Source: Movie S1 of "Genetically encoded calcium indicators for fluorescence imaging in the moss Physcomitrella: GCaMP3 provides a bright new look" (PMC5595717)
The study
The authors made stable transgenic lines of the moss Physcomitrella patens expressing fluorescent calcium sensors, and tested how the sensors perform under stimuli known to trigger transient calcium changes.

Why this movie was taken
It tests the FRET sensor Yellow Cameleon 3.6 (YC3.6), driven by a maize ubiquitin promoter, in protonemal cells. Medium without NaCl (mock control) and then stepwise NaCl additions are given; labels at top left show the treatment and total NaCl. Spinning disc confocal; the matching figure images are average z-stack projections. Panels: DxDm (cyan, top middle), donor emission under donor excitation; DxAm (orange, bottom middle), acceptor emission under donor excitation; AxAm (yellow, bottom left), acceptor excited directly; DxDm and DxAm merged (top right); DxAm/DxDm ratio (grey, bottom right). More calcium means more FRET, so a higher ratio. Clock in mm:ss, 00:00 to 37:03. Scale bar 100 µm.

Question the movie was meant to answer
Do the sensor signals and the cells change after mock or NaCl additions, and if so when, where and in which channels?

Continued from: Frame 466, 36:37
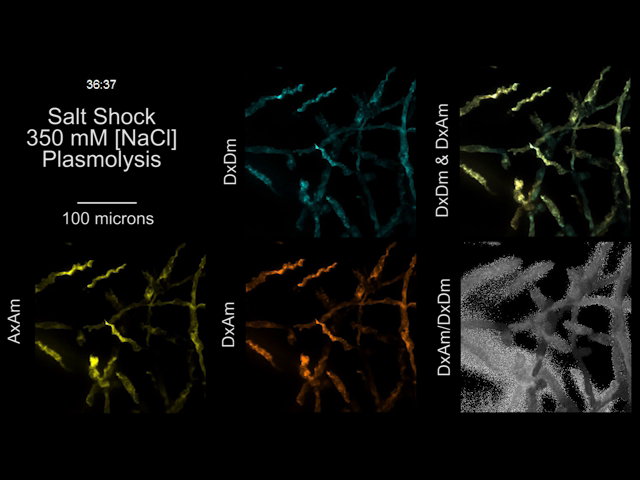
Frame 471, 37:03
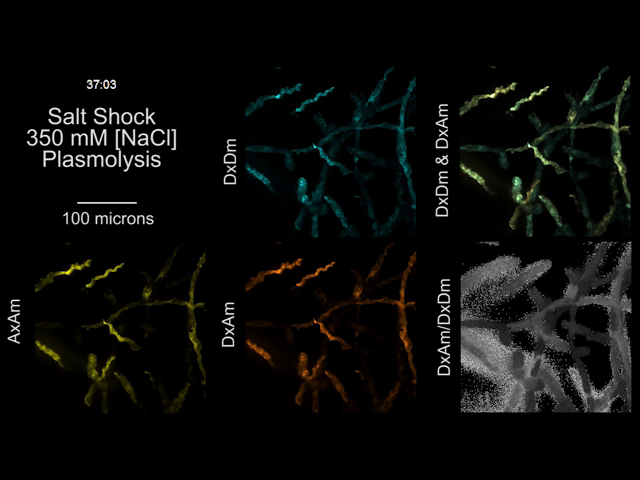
The plasmolysed protonema divides into cells that keep a working sensor and cells whose acceptor is failing. Within 26 s AxAm falls by about half or more in the bright blunt cell, the filament rising from the upper branch point, the outer long filament, the lower cross-filament and the short side branch, while DxDm mostly changes much less. The ratio drops there too, in several cells below the level before the step. Where AxAm is kept, in the long round-tipped cell, its short neighbour, the cross-filament and the middle of the long filament, the ratio eases only slightly and remains about one and a half times its earlier level. These cells are still thin, wavy threads.

Calcium release alone cannot explain a falling ratio with AxAm also dimming, so clearance by pumps is not shown here. Acidification is a good candidate: in other plant cells, YFP fluorescence is extinguished when cytosolic pH falls during cell death, perhaps after the acidic vacuole ruptures [PMC3009963]. The blunt cell looks rounder again, its AxAm weaker and more spread out, which would fit membranes giving way, though chloride or redistribution could contribute. In the threads that kept AxAm, calcium probably stays high.

Across the movie, the mock and 100 mM steps gave scattered or travelling rises, 150 and 225 mM recruited progressively more cells, and only 350 mM visibly plasmolysed them. Recovery of volume or survival was not recorded.

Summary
YC3.6 reports cytosolic calcium in protonemal cells: calcium binding raises FRET, and pumps and exchangers probably restore the resting level. Before treatment, cells already fired brief rises (02:22, 04:45, 09:06), some of them travelling along a filament. An episode already under way when the mock was announced (09:55) ran along the cross-filament and long filament until 10:43. 100 mM NaCl (label 16:41) brought similar scattered rises and one strong pair of cells (18:39–19:05). After 150 mM (21:03), many cells fired from 21:52 and the last cleared by 23:53. After 225 mM (28:40), more fired from 31:04, the response moved through the protonema, and calcium was near rest by 34:14. After 350 mM (34:14), calcium stayed low until water loss pulled protoplasts into wavy threads between 35:51 and 36:37, with a high ratio in many. By 37:03 the ratio had fallen mainly where AxAm had also dimmed; threads that kept AxAm kept a high ratio.

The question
The movie answers this partly. Shape change is clear: cells stay full through 35:51 and are plasmolysed at 36:14–37:03, after 350 mM only. Calcium responses to 150 and 225 mM are probable: DxDm falls, DxAm and the ratio rise, and AxAm stays steady. Of 26 sampled regions, at most 2 were raised by a fifth or more at once before treatment, 3 around the mock and 2 after 100 mM, against 7 after 150 mM and 11 after 225 mM. The mock and most 100 mM rises cannot be separated from spontaneous firing. The one- to three-minute delays are plausible: in the same study's GCaMP3 movie, a widespread rise appears about two minutes after a 100 mM label. That line also responds to 100 mM far more broadly than this field does. At 350 mM the ratio rises, but AxAm changes as protoplasts shrink, so calcium is less certain. This is one field with cumulative doses and no late mock, so dose dependence is only suggested.

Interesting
1. The outer cell of the long filament fires repeatedly, at about 09:06, 11:55, 16:41, 21:52, 26:16 and 32:39, roughly every three to six minutes, before and between salt steps. All but the last start at its outer end and sweep inward at about 2 µm/s. I am confident of the repetition, not its cause. Other moss protonemata show spontaneous waves of about a minute, affected by light and by recent handling [PMC12944216]. Varying light dose and adding a channel blocker such as lanthanum would test this.

2. The cross-filament and long filament fire in sequence around the mock (09:55–10:43), again at 26:16–27:52, and after 225 mM (32:15–32:39). The repeated route makes relay between joined cells likely and staggered salt arrival an insufficient explanation. My confidence is moderate, because images are about 24 s apart. Faster imaging, or laser ablation of an intervening cell, would test it.

3. After plasmolysis, AxAm falls by about half or more in the blunt cell and several filaments while DxDm mostly persists (37:03), and the ratio falls with it. Acidification, as in dying plant cells where YFP is extinguished [PMC3009963], chloride entry or bleaching may impair the acceptor; simple leakage should dim both. I am confident of the dimming, not the cause. Test with pH and chloride sensors, a calcium-insensitive YC3.6, equiosmolar sorbitol, and washout with a viability dye.

